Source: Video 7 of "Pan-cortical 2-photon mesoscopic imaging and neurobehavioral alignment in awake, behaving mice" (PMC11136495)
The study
The authors develop head mounts and cranial windows for imaging much of the mouse neocortex, and use widefield sensory maps to help assign imaged neurons to cortical areas of the Allen atlas.

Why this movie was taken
It is the whisker part of the mapping in the side mount (right cortex, head rotated 22.5 degrees), under 1.5-3% isoflurane. One-photon widefield fluorescence of GCaMP6s, a calcium indicator in excitatory neurons. A piezo actuator deflects the left whiskers (described as a 1 s burst of sweeps at 5 Hz, about 10 s between stimuli). Top left: cortex, labelled raw F, 0.5x speed; top right: mouse, probably from another session, as in the companion videos. Bottom: mean dF/F (%), 0-2 s; black dashed line at 1 s, probably stimulus onset. Later panels: colour-coded mean of 27 responses and a grey dF/F image at +260 ms, marked (1) on the trace. Dashed red circle: S1b (primary somatosensory barrel cortex), probably the trace region. A, P, L, R: orientation; ml: midline. Whether imaged through skull or window is not stated; no scale bar.

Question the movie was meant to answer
Does cortical fluorescence change with whisker deflection and, if so, where and when?

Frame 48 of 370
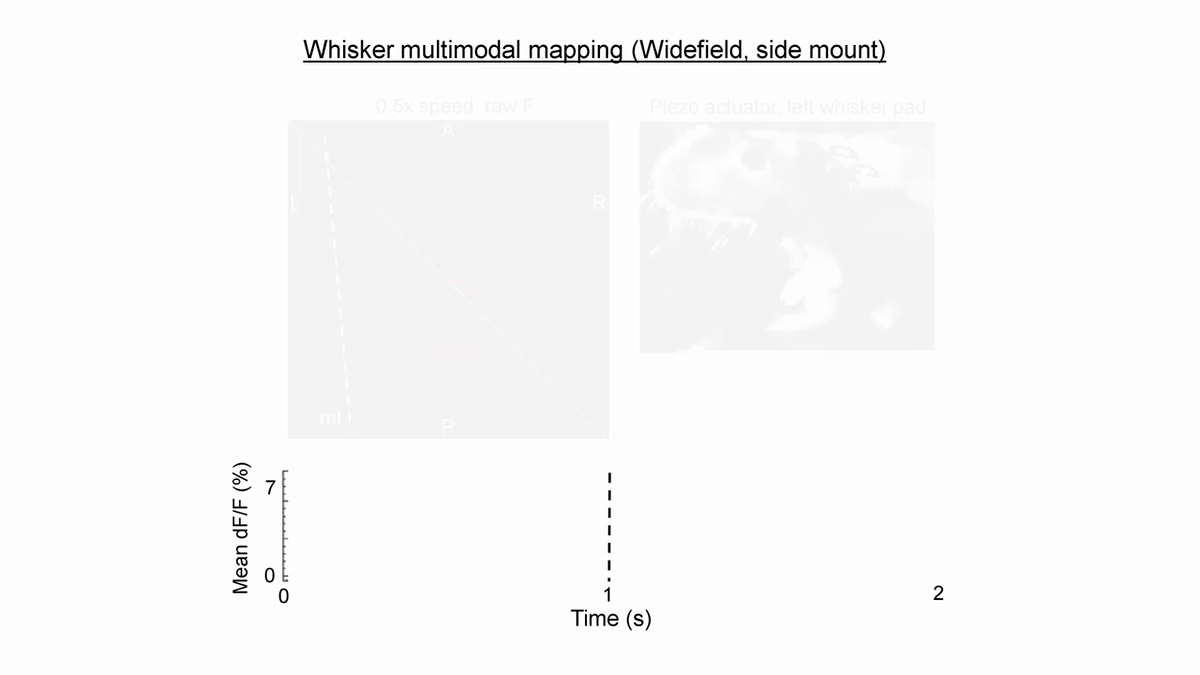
The system is the mouse's whisker-to-cortex pathway. Deflecting a whisker bends mechanosensory endings in its follicle. From other work, trigeminal ganglion neurons carry those spikes to the brainstem, where the pathway crosses the midline and relays through the thalamus, mainly VPM, to the barrel cortex (S1b), arriving within about ten milliseconds. Left-whisker input should therefore reach the right hemisphere imaged here. Excitatory neurons there admit calcium as they fire, and GCaMP6s brightens when it binds that calcium. The signal pools many cell bodies and their processes, and GCaMP6s is slow, so responses to sweeps 200 ms apart will probably merge. Blood also absorbs light, so later changes in raw fluorescence could be partly vascular.

The experiment asks whether piezo-driven deflection raises activity in S1b, and whether other areas join in. Isoflurane suppresses whisking and arousal-related activity, which should help isolate the passive sensory response, though it also dampens cortical excitability and can promote slow, synchronous activity.

Cortical activity cannot be judged yet: the panels are still fading in, with the mouse's snout and whiskers only faintly recognisable, and no dF/F trace has been drawn before the 1 s line. The empty plot is not evidence of a silent cortex.

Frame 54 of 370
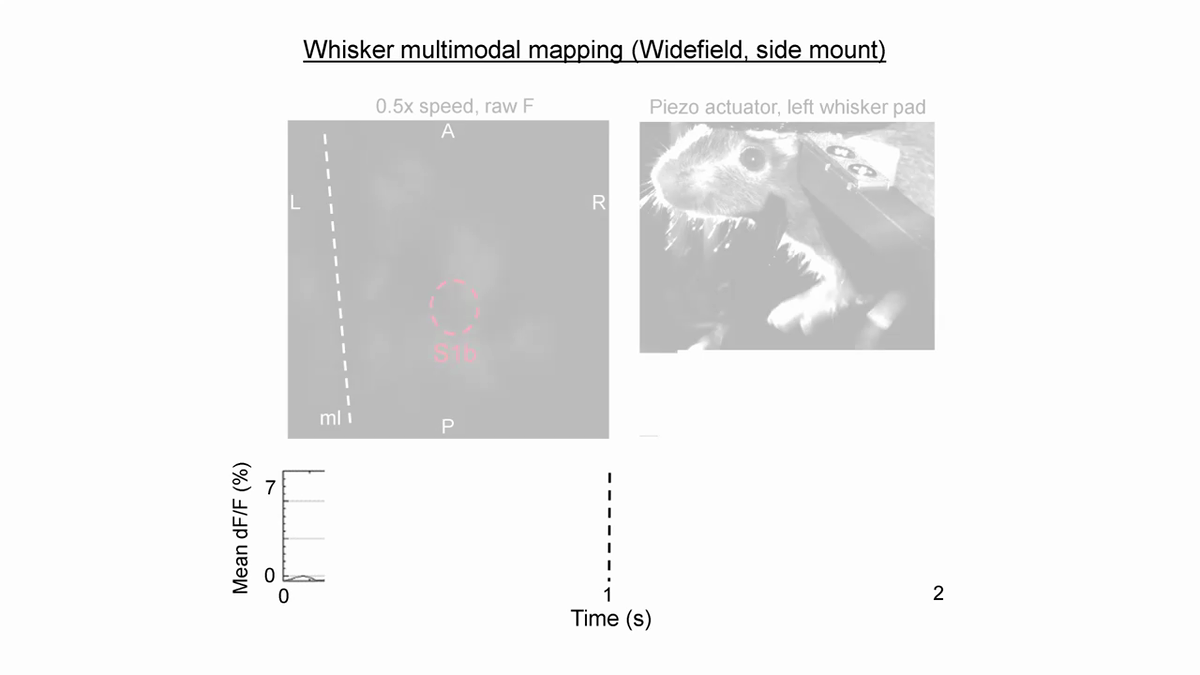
The barrel cortex is at its pre-stimulus baseline. The first tenth of a second or so of mean dF/F stays close to zero, with a bump well under 1% that is probably noise, a pulse-related ripple or residual spontaneous activity. The trace is probably the S1b average in one example trial, as the companion whisker and sound recordings label theirs, rather than the mean of 27. Spontaneous firing would then not be averaged away, so the flat start suggests little slow activity in S1b at this moment.

Raw fluorescence is uneven across the right hemisphere, with faint patches toward the front, just anterolateral to S1b and further lateral, while S1b itself does not stand out. These patches could reflect ongoing activity under isoflurane, but resting GCaMP6s level, vessels and uneven illumination also shape raw F, and one frame cannot separate them. The overall change since the last frame is the panel fading in, not calcium entry. This baseline is the reference for any whisker-evoked rise after 1 s.

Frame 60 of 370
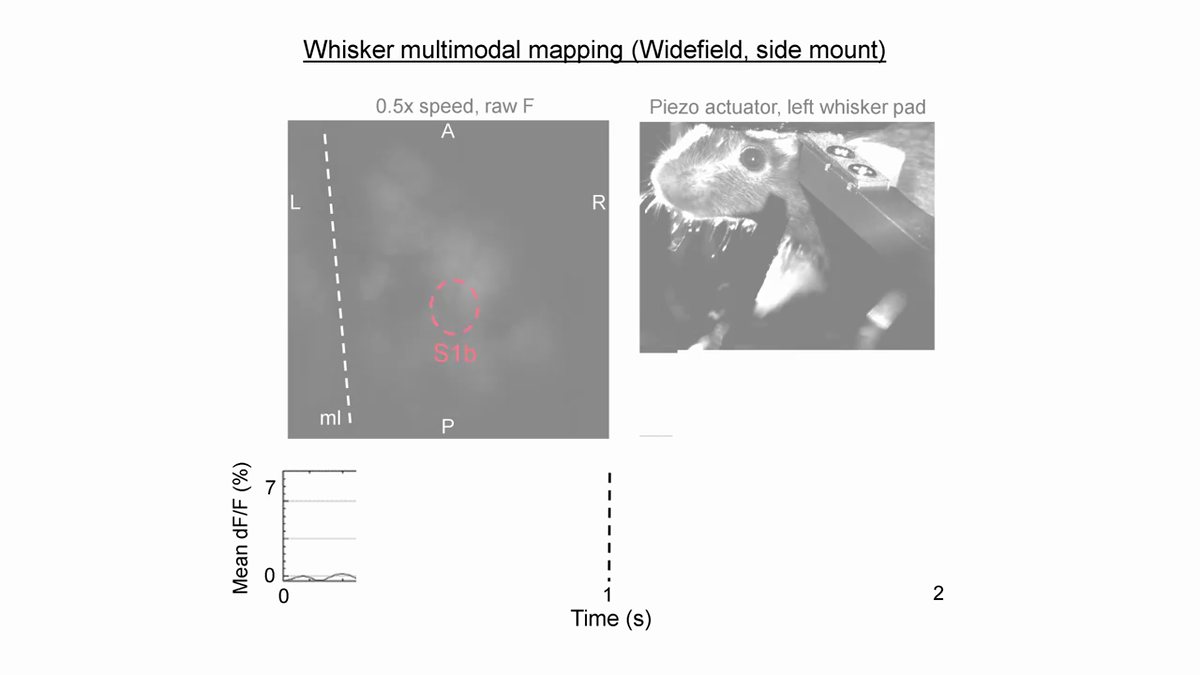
The barrel cortex is still at baseline about 0.2 s into the plotted epoch, as expected before any whisker input. Mean dF/F makes a second small bump, still well under 1%, about 0.12 s after the first. GCaMP6s decays too slowly to follow separate bursts of firing well at that spacing, so residual noise or a heartbeat-related change in blood absorption are also plausible. A pulse would survive if the trace is a single trial, though two bumps do not establish a rhythm.

The raw-F patches, including the one just anterolateral to S1b, stay in place and become clearer as the panel fades in. That favours stable differences in indicator level, vessels or illumination, though slow activity under isoflurane remains possible.

The mouse lifts and swings its forelimb, and its whiskers shift, which looks awake rather than anaesthetised. This supports a separate session, so its movements should not be matched to this cortical signal.

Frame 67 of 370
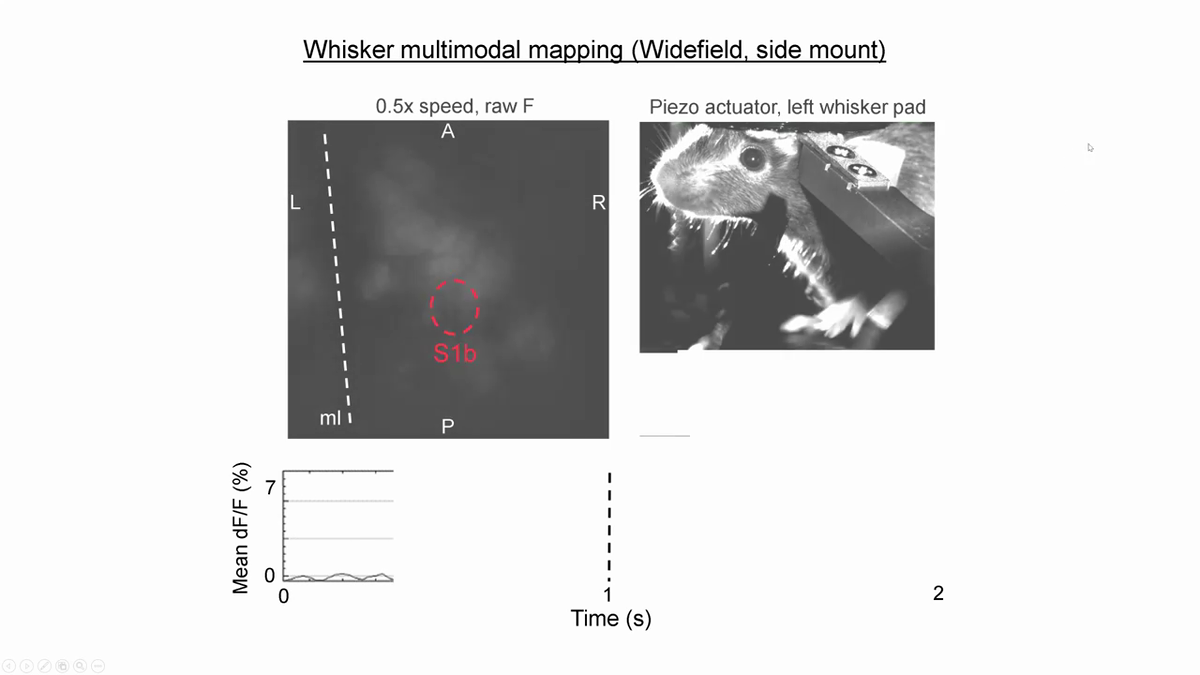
The barrel cortex is still at rest about 0.34 s into the epoch, with no sign of whisker-driven calcium entry. Mean dF/F makes a third bump, again well under 1%, and the three are spaced a little over 0.1 s apart, or about 8-9 per second. That regularity makes random noise somewhat less likely. It equals roughly 500 beats per minute, within the range measured in isoflurane-anaesthetised mice (PMC8558381), so pulsing blood absorption is a reasonable guess, and it does not match the 5 Hz sweeps.

The raw-F pattern is clearer, although the panel is still only about two-thirds faded in: a band runs from anteromedial cortex to just in front of S1b, with weaker patches near the midline and posterolaterally. S1b remains comparatively dim. The patches hold their positions, so I see no wave of activity crossing the cortex.

The mouse extends its forelimb and spreads its digits, again looking awake.

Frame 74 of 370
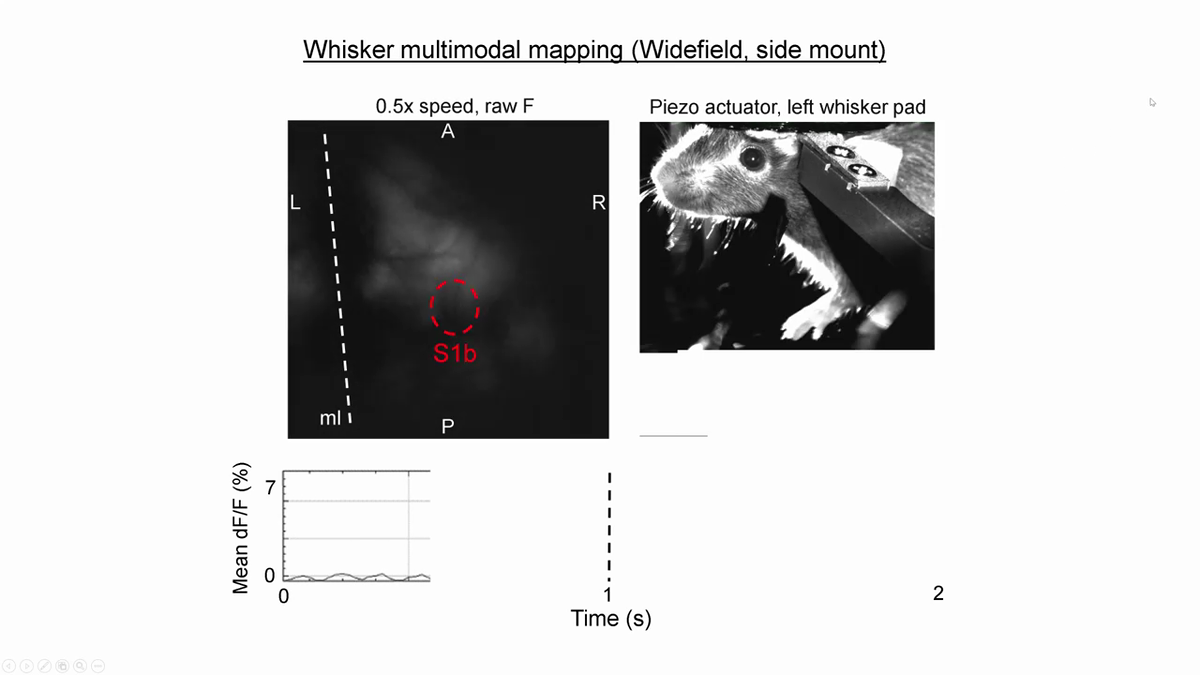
The barrel cortex remains at its pre-stimulus baseline about 0.45 s into the epoch. Mean dF/F makes a fourth sub-1% bump, again about 0.12 s after the last, so a rhythm near 8-9 per second now looks more likely than random noise. Separate bursts of firing would tend to blur together in GCaMP6s, so a pulse-related or acquisition-related ripple seems more plausible, but the trace alone cannot identify it.

Outside S1b, the band from anteromedial cortex to just in front of S1b stands out more, while the posterolateral patch stays faint. A purely uniform fade should raise both alike, so regional spontaneous activity under isoflurane may contribute, although the unfinished fade still complicates this comparison. Thin dark lines now visible across the band are probably surface vessels absorbing light.

The mouse draws its forelimb down and its whiskers change position, again consistent with a separate awake session.

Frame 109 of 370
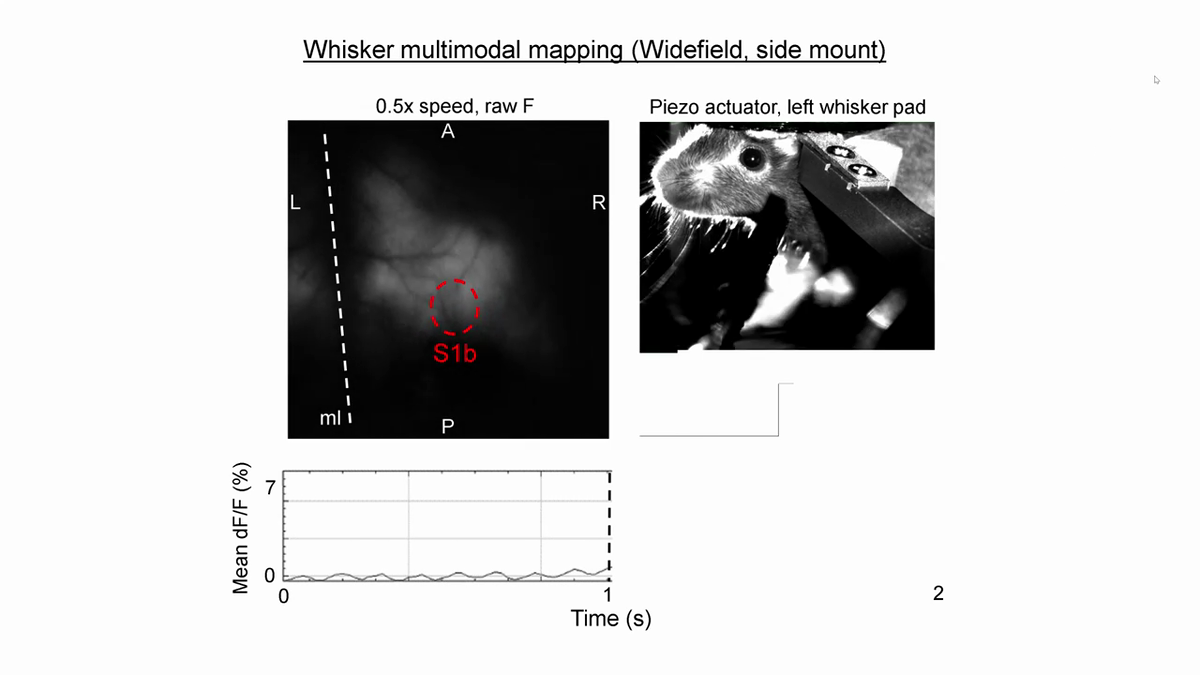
The cortex reaches the marked stimulus onset without a clear whisker response yet. The 8-9 per second ripple continues to 1 s and appears in step across the imaged cortex, medial, anterior and lateral to S1b and even beyond the midline. A shared pulse in blood absorption or illumination explains that better than S1b firing. A related dorsal-mount recording ripples faster, about 11 per second, which fits a heart rate differing between sessions, though it does not prove it.

Raw fluorescence strengthens along the anteromedial band, in front of S1b and most steeply just medial to it, while the posterolateral patch hardly changes. Regional activity that shifts under isoflurane probably drives this, because it starts before the step trace under the mouse, probably the piezo command, rises at about 0.93 s on the plot. S1b itself brightens a little too, and mean dF/F ends about 0.7% above zero, so that final rise is at least partly pre-stimulus drift plus ripple. The step and the dashed line still disagree by roughly 0.07 s.

The mouse repeatedly swings and plants its forelimb, as in stepping, again consistent with a separate awake session.

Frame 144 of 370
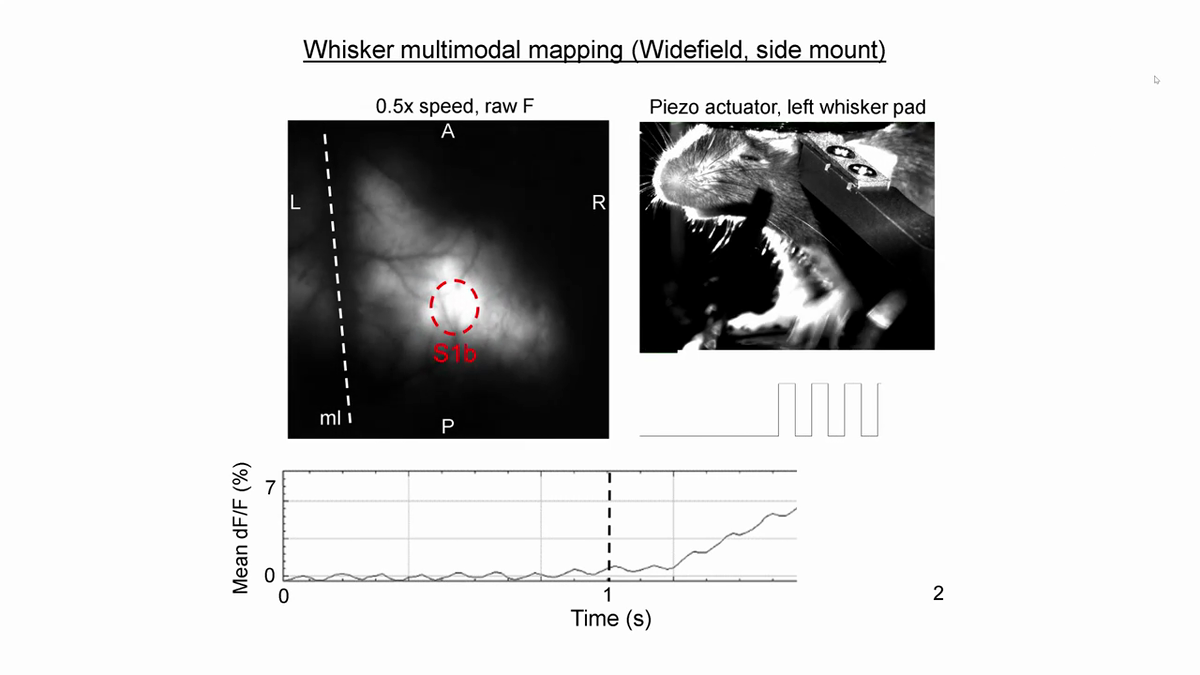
The barrel cortex now responds strongly: mean dF/F stays just under 1% until about 1.2 s, then climbs to roughly 5.5% by 1.57 s, as S1b becomes the brightest cortex in raw F. Repeated deflections are probably driving excitatory neurons through the thalamus, with calcium accumulating faster than GCaMP6s releases it. The shoulders on the rise keep the 0.12 s spacing of the earlier ripple rather than the 0.2 s of the pulses, so they don't show separate responses to each sweep. Increased blood absorption would usually dim fluorescence, so it is an unlikely cause of this rise.

The steep rise lags the marked onset by 0.2 s, far beyond the expected relay delay. The companion dorsal-mount whisker response begins within about 0.1 s, so indicator kinetics alone are unlikely to explain the lag; deeper anaesthesia, build-up across sweeps or imperfect alignment could add to it.

S1b, posterolateral and anteromedial cortex all start to climb within about 0.03 s of one another, so no spreading front is resolved. Direct thalamic drive to several areas, fast corticocortical transfer and scattered light all remain possible.

The mouse narrows its eye soon after the step begins and keeps it narrowed, a plausible blink or startle in its own session.

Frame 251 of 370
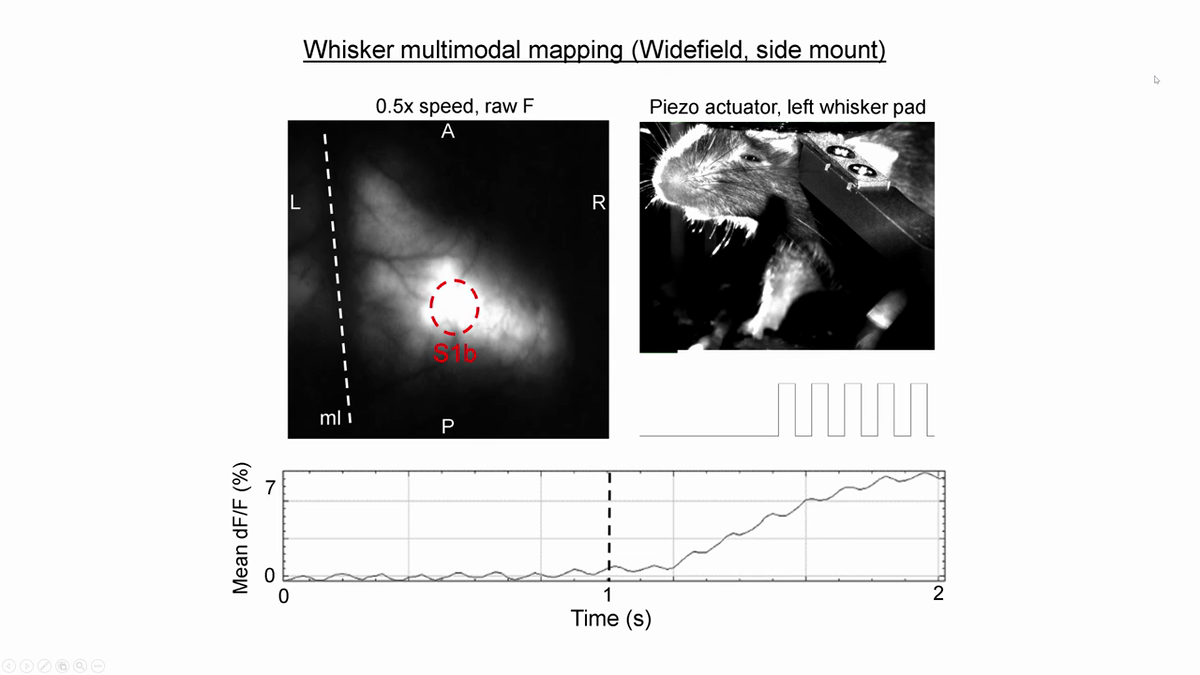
The barrel cortex keeps gaining calcium signal through the rest of the stimulus, but more slowly: mean dF/F rises from about 5.5% to 8% by 1.95 s and flattens over the last 0.15 s. The five deflections, 0.2 s apart, fit a 1 s burst at 5 Hz. The flattening probably means that calcium clearance and GCaMP6s unbinding are catching up with new entry, perhaps because thalamocortical responses adapt to repeated input. Delayed blood-volume increase could also trim the signal. The final dip is no larger than the continuing 0.12 s ripple, so it doesn't show recovery.

S1b is now saturated in the raw-F display, so only the trace can show its slowing. Cortex posterolateral to S1b keeps brightening in proportion to that trace, neither lagging it nor overtaking it, while the anteromedial band and the cortex medial to S1b level off earlier. Lateral cortex, possibly including S2, is therefore driven through the whole burst much as S1b is, although scattered light may contribute. The earlier levelling medially may reflect adaptation there or the fading of the spontaneous activity that preceded the stimulus. The picture then freezes at 2 s, so decay after the stimulus is not shown.

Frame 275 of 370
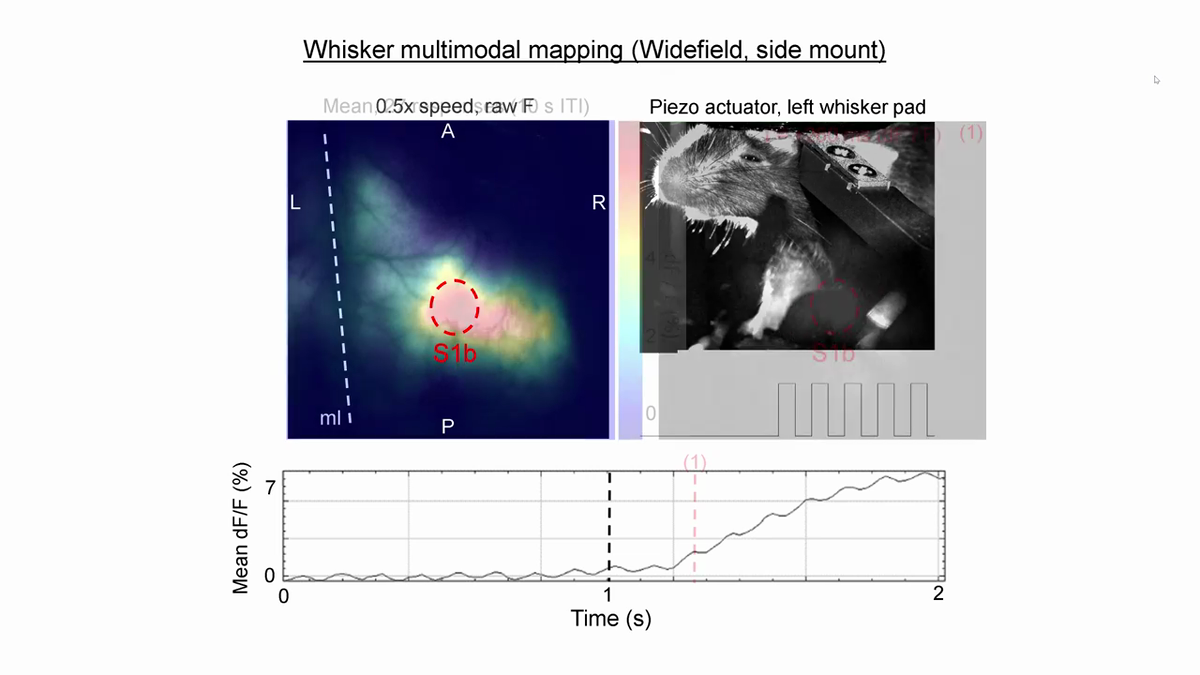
The cortex shows no later activity here, because the recording is still held at 2 s while the summary of 27 responses fades in over it. The averaged map already places the strongest response in S1b and in a tongue of cortex running posterolaterally from it, with a weaker response toward the anteromedial cortex. Since averaging should weaken activity not locked to the whisker stimulus, this favours evoked recruitment of the posterolateral cortex, probably including S2, over purely spontaneous activity. Scattered light and signal carried in axons could still broaden the area, and the frozen raw F beneath still contributes to local brightness.

Marker (1) falls about 260 ms after the marked onset, at the first shoulder of the rise, where mean dF/F is only about 2%. Only about two of the five drawn deflections precede it, so it should show which cortex the first sweeps drive, before most of the calcium has built up. The matching dF/F image is still too mixed with the mouse view to judge.

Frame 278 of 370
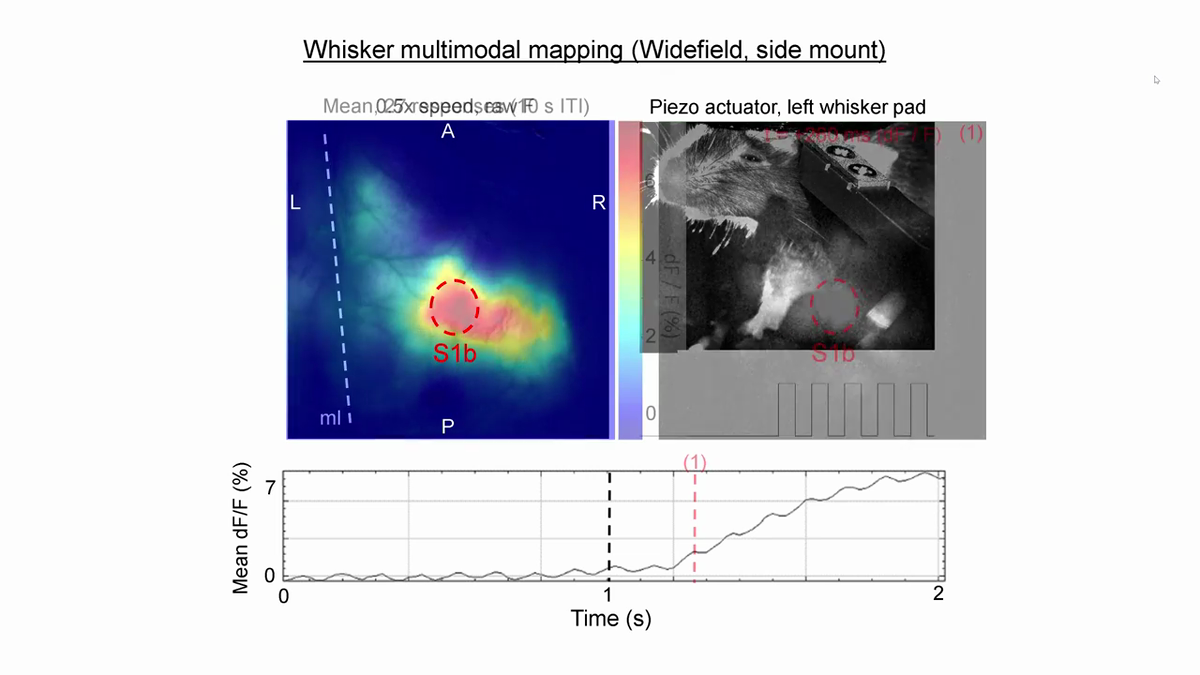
The cortex itself does nothing new here, since the recording is still held at 2 s, but the clearer average of 27 responses shows better how whisker input is distributed. S1b and the cortex lateral and slightly posterior to it share the upper end of the dF/F scale, with activity falling off around them. The anteromedial patch near the midline is much weaker. The frozen raw F still makes up about half of what is shown, so exact values have to wait.

The lateral focus is nearly as strong as S1b, so scattered light alone is unlikely to explain it. S2, which receives both thalamic and S1 input, is a good candidate. Auditory cortex also lies in this direction: in the companion side-mount tone map, A1 sits at about the place where this focus tapers off laterally, so sound from the piezo could contribute to the outer part. The anteromedial patch may be whisker motor cortex, a known S1 target, but its brightening before the step means a stimulus-locked part must be confirmed once the raw image clears.

